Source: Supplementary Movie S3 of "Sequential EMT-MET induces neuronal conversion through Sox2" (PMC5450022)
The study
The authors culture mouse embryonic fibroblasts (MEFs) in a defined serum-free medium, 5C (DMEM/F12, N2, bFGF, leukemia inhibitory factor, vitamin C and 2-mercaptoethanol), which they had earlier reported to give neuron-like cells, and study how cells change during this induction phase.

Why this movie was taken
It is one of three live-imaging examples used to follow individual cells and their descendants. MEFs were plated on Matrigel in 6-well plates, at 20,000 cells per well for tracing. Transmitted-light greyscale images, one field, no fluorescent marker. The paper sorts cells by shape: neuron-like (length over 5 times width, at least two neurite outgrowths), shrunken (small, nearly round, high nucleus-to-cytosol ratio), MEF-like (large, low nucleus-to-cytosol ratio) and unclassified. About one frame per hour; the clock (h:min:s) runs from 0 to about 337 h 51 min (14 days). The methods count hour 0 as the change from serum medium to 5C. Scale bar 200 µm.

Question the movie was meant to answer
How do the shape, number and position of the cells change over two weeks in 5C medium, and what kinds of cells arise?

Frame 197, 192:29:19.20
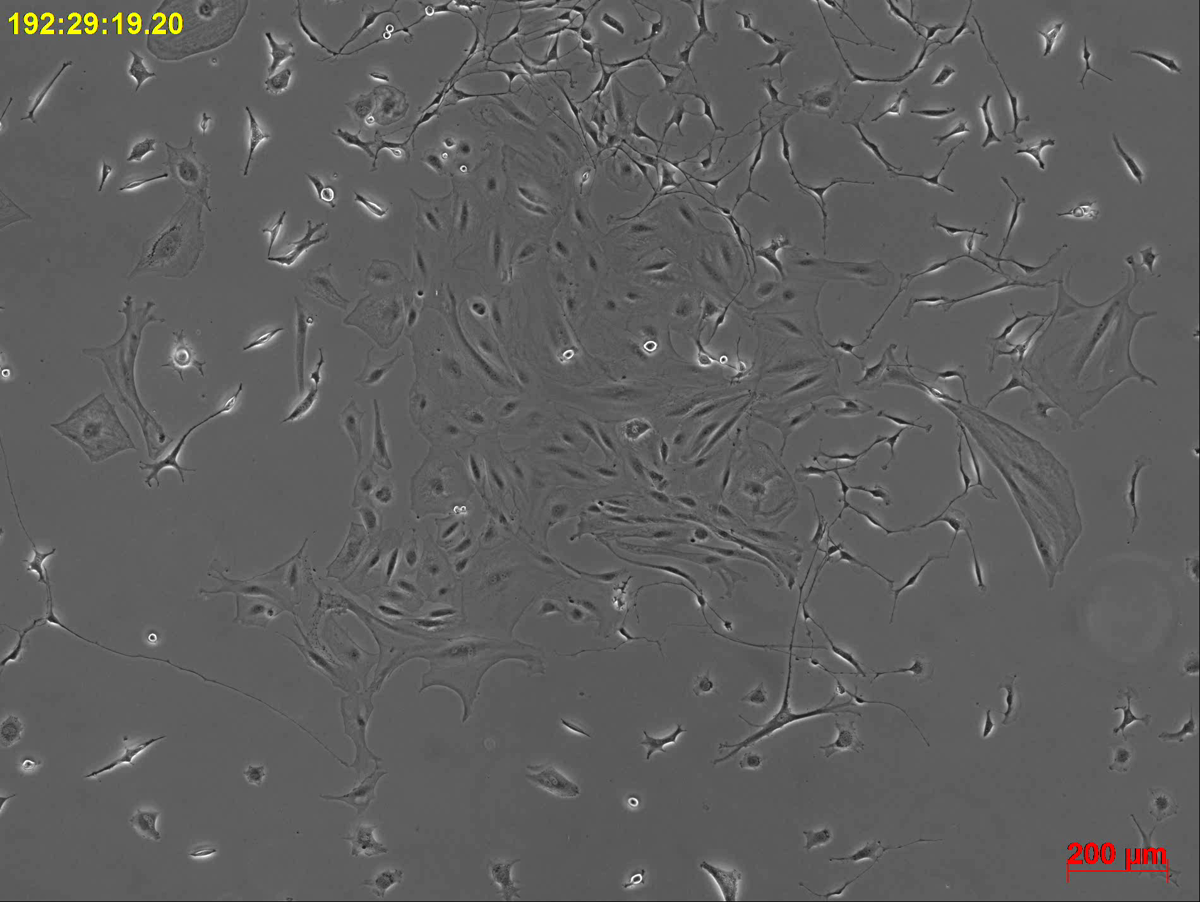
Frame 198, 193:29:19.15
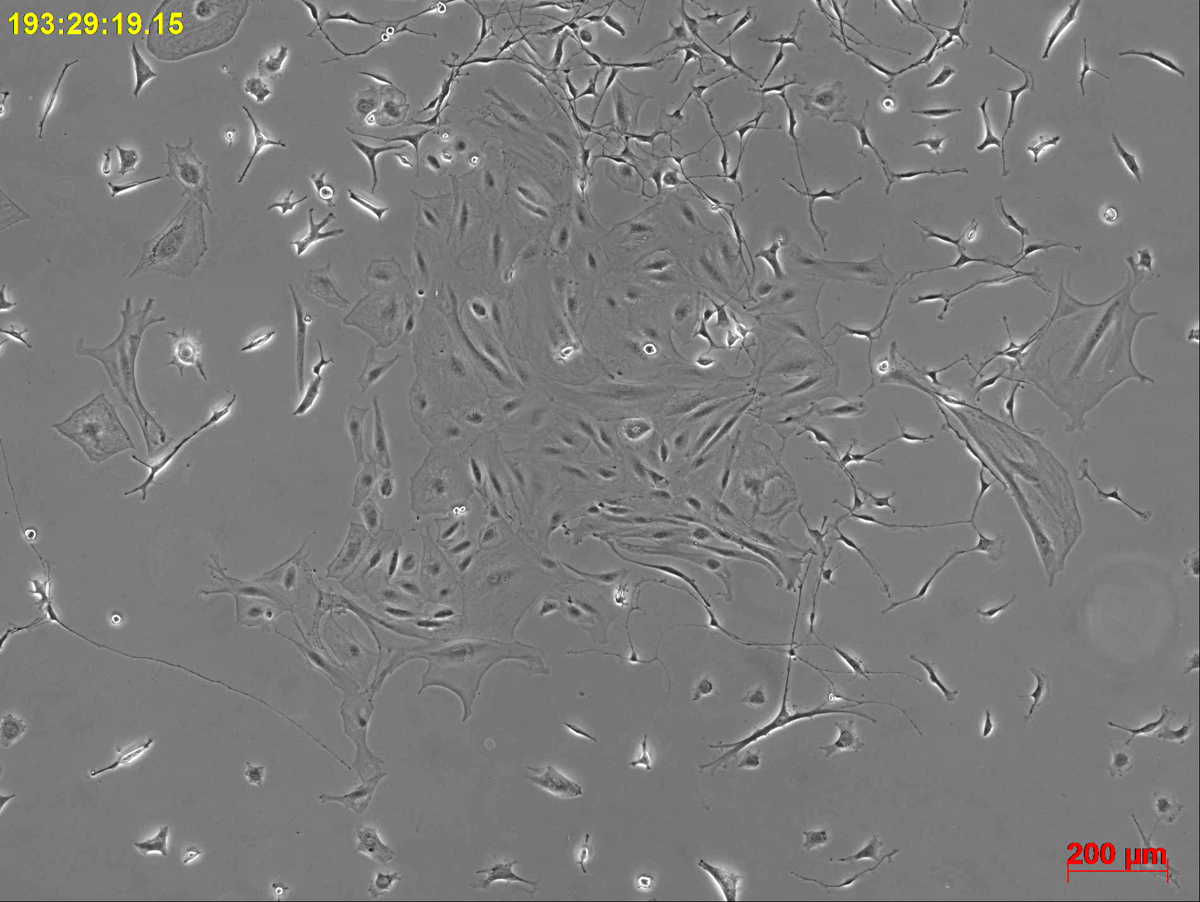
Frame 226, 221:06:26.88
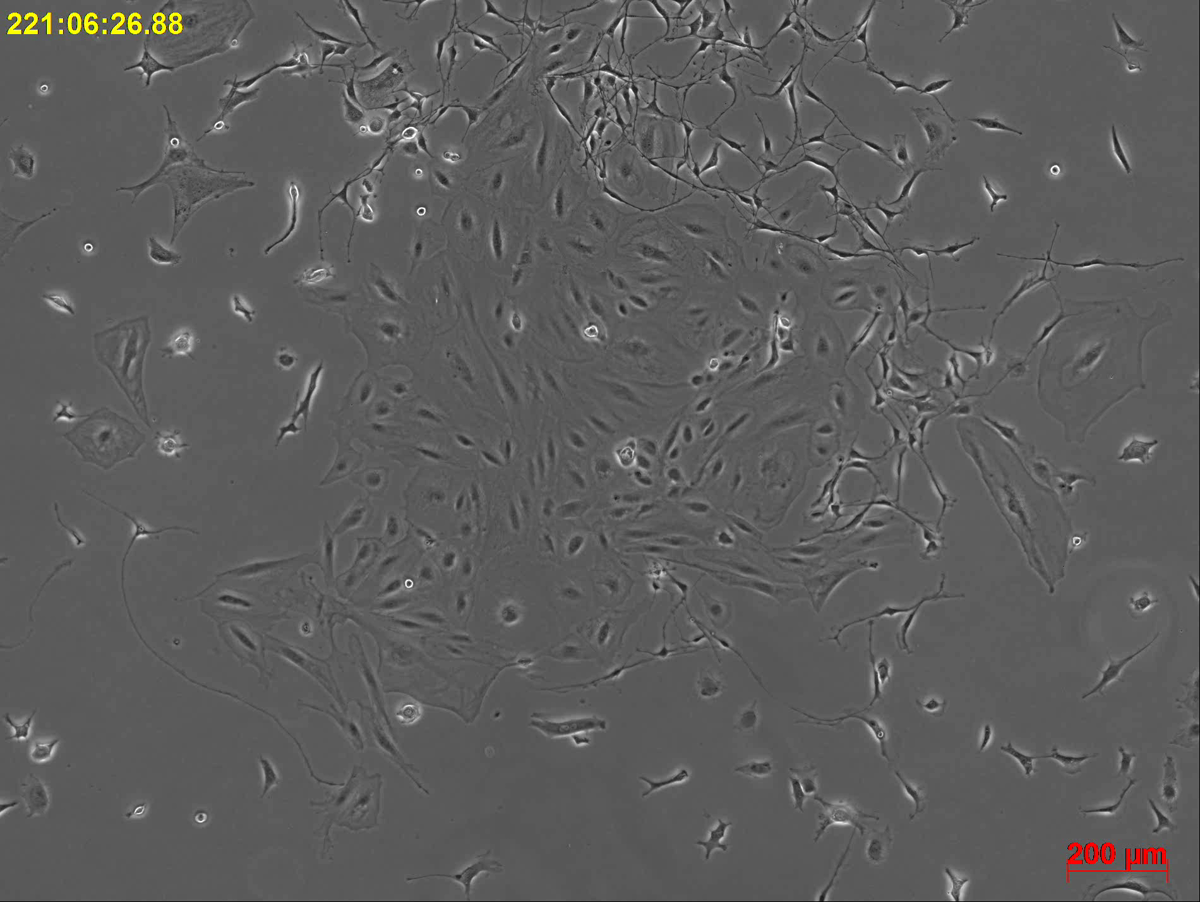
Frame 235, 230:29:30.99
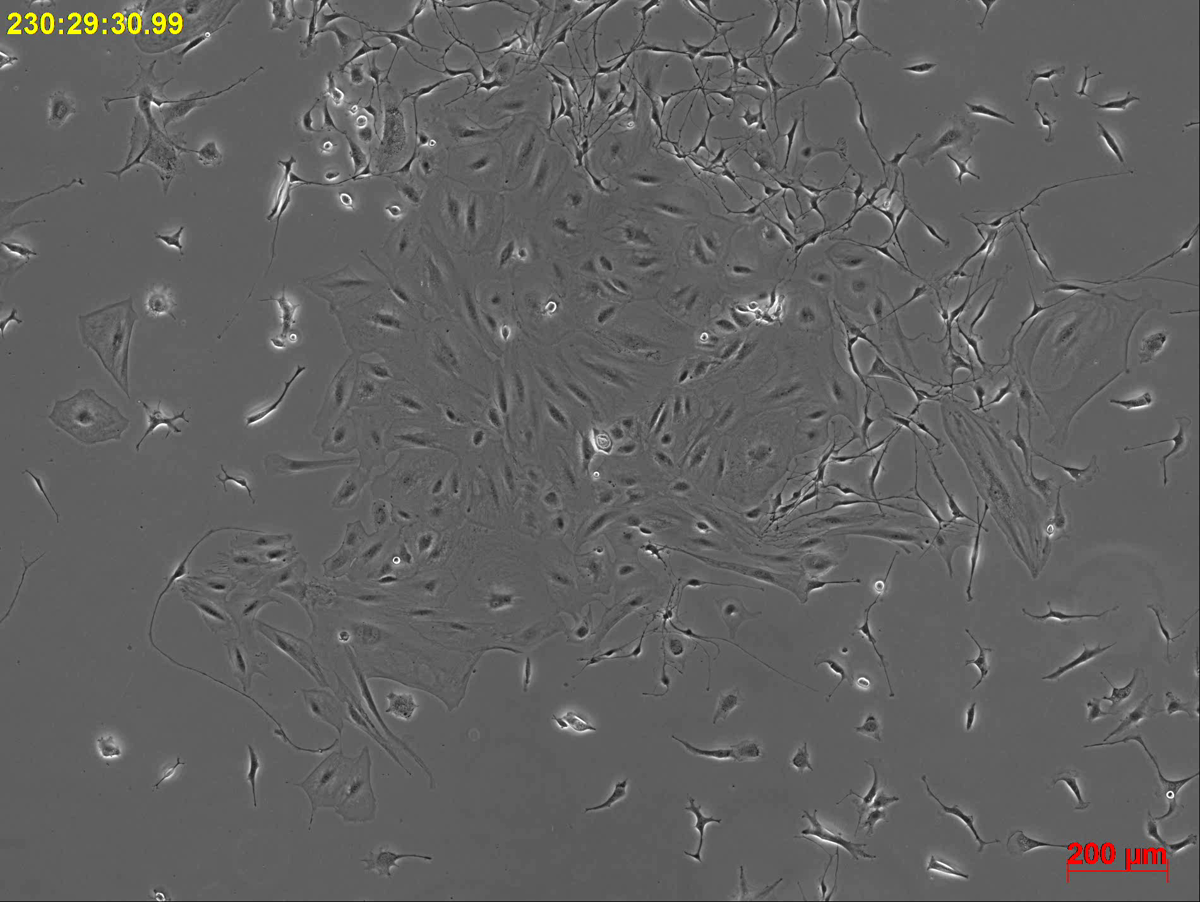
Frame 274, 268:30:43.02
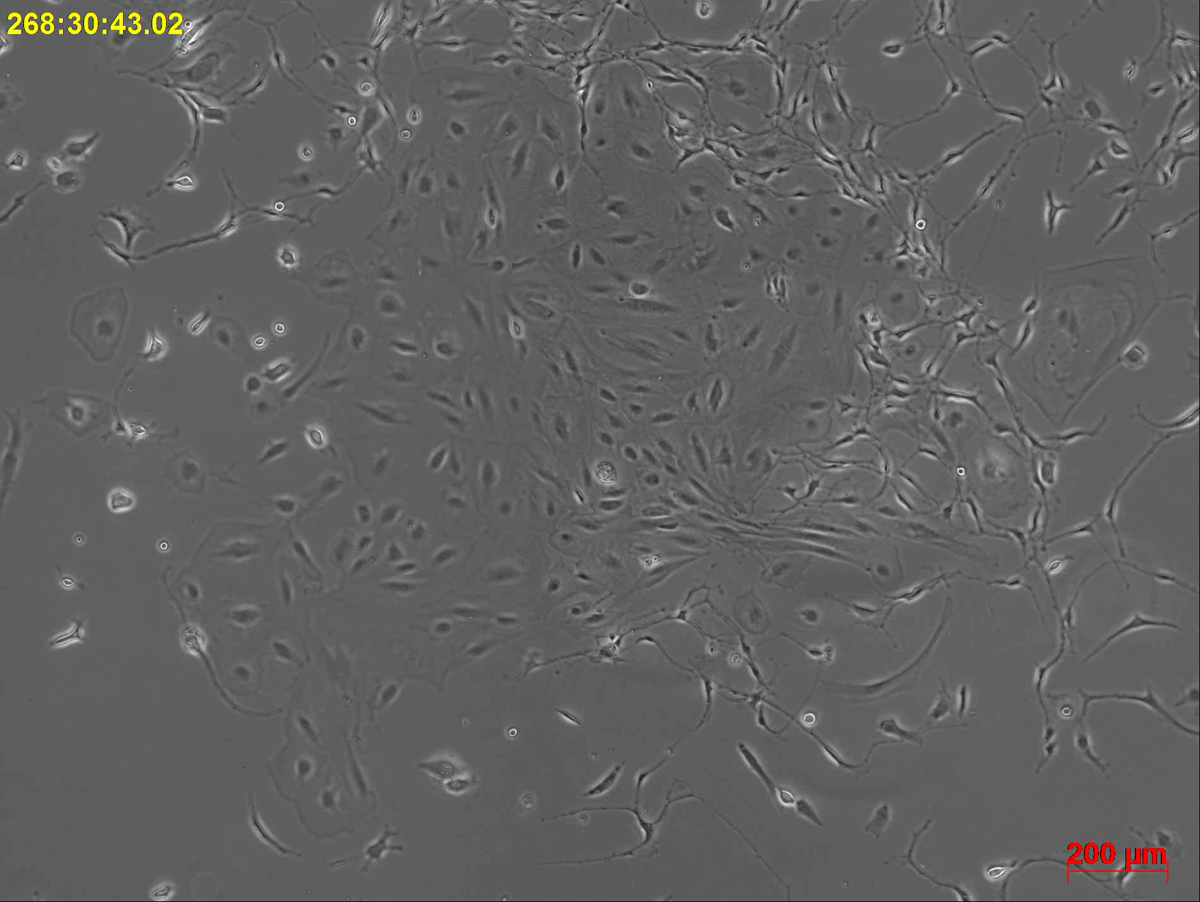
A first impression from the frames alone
The motile network surrounds the sheet but does not overrun it during about 150 h. From about 182 h thin-armed cells crowd the sheet's edge, and their arms repeatedly touch it, yet a strongly contrasted boundary remains to 338 h. Network cells condense into cords and a late fan while sheet cells remain low and broad. This could reflect differential adhesion, contact repulsion, stiffness preference or matrix laid down by the sheet. The segregation is visible; its molecular cause is not. Some small compact cells on top of the sheet may be exceptions.

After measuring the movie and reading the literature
Thin-armed cell network surrounds, rarely enters, flat sheet
As mouse fibroblasts change in a neuron-inducing medium, a crowding network of thin-armed, neuron-like cells gathers along the edge of one flat cell sheet for about six days and seldom enters it, while it readily fills nearby bare ground.

In 5C medium, fibroblasts give rise to flat MEF-like cells and thin-armed neuron-like cells. In Movie S3 flat cells form one growing sheet, and from about 182 h the thin-armed network crowds its top and right sides. The first reader's observation holds for this sheet. What it means stays open: independent sheets, labels, remixing and molecular blocks are all missing.

Frames are neither duplicated nor seriously drifting. The main test asks where the network goes next. Squares free of network near frame 230, at similar distance from it, were followed to the end: long processes entered 5 of 41 sheet squares and 16 of 19 bare squares; from frame 260 the counts are 3 of 53 and 9 of 10. The less specific halo score separates them less, 17 of 41 against 17 of 19, partly because it catches sheet nuclei and dividing cells. Network signal peaks just outside the late edge and is low just inside, with a second bump deeper in the sheet. Cord alignment is weak.

Exclusion is not absolute. Cells that entered through a gap at frames 178-210 were enclosed and an islet remains to the end, dark-bodied in a pale gap; a pocket persists at the right. Such cells stay visible, so wholesale mixing hidden by contrast is unlikely. In one hourly stretch a wedge and a crossing process appeared and did not last, but contacts were not counted throughout.

Replication is weaker than it looks. Movie S1 is an overlapping tile of the same field, so there are 0 independent repeats. In S2, thin-armed cells lie across one shrunken-cell colony, a contrast that argues against packing alone but involves another cell type.

The best reading is that the sheet is poor ground where network cells stop and gather (inferred, 55%). Clonal patches that meet and jam remain a serious rival (35%): comparison with bare ground cannot tell occupied from actively excluding, and Supplementary Fig. 3d shows MEF-like cells growing into a patch. Eph-ephrin, N-cadherin, stiffness and matrix are untested.

The paper shows patches in Fig. 2a and traces lineages, but no boundary was found in what was read and viewed. Similar sorting is known for Schwann cells and fibroblasts (cited in PMC7005302), tumour cells and epithelium, and neurites and myofibroblasts. It is a new setting for a known behaviour.

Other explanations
(a) Clonal territories plus simple occupancy: patches grow, meet and jam; a covered surface offers less free substrate than bare ground. 35%. For: the bare-ground comparison cannot separate occupied from actively excluding; islets sit in pale gaps; Supplementary Fig. 3d sample 4 follows MEF-like cells growing into a patch. Against: in S2 thin-armed cells lie across a colony, but it is one colony, another cell type, and looser when first entered.
(b) Hidden mixing by loss of contrast: 5%. Against: enclosed network cells keep dark bodies and halos for over 100 h. Entering cells that flatten and convert are not excluded.
(c) Sheet advance pushing the network outward: 5% alone, probably a contributor. The right edge moves from about x 840-860 (frame 230) to 930-950 (343), by eye on gridded frames.
(d) Drift, splice or focus artefact: under 1%; focus is soft near frames 270, 310 and 320.

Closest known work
Nearest by behaviour: PMC7005302 (passages opened), on Sox2 in Schwann cells. It summarises Parrinello 2010 (original not found or opened): fibroblast-lineage cells do not intermingle with Schwann cells but repulse them, and ephrin-B/EphB2 clusters them through Sox2 and N-cadherin. Same: non-mixing with fibroblasts, clustering, Sox2 rising in the culture (Fig. 4a). Differs: Schwann cells, not neuron-like cells arising in the same fibroblast dish.
PMC6589087 (passages opened): fibrosarcoma cells segregate from epithelial cells through EphB2/ERK repulsion; fibroblasts intersperse. Repulsion is demonstrated there, not here.
PMC6113331 (passages opened): neurites show contact inhibition with myofibroblasts but grow readily across fibroblasts. Alpha-SMA state is unknown here.
PMC5450022 (source) and PMC4696146 (first 5C paper, passages opened): same cells; no boundary analysis in the parts read. One search on segregation during neuronal conversion gave no match by title or opening.
Left as new: a six-day record of one such boundary in an unmixed, converting fibroblast culture, with 5 of 41 sheet against 16 of 19 bare squares entered.

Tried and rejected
Automatic texture outline of the sheet failed, so outlines are hand-drawn. Raw halo inside the sheet is inflated by round cells and debris, so elongation and process filters were used; the elongated-halo count still gives 17 of 41 sheet squares entered. Movie S1 as a replicate: rejected, same field. Ridge density in S2 (25-27 per 1,000 px inside the colony, against 2.3 in the main sheet) is not a fair comparison because it also marks shrunken-cell outlines. Template matching in a check returned nothing and was redone. The cord-alignment result is weak (p = 0.043) and not relied on.

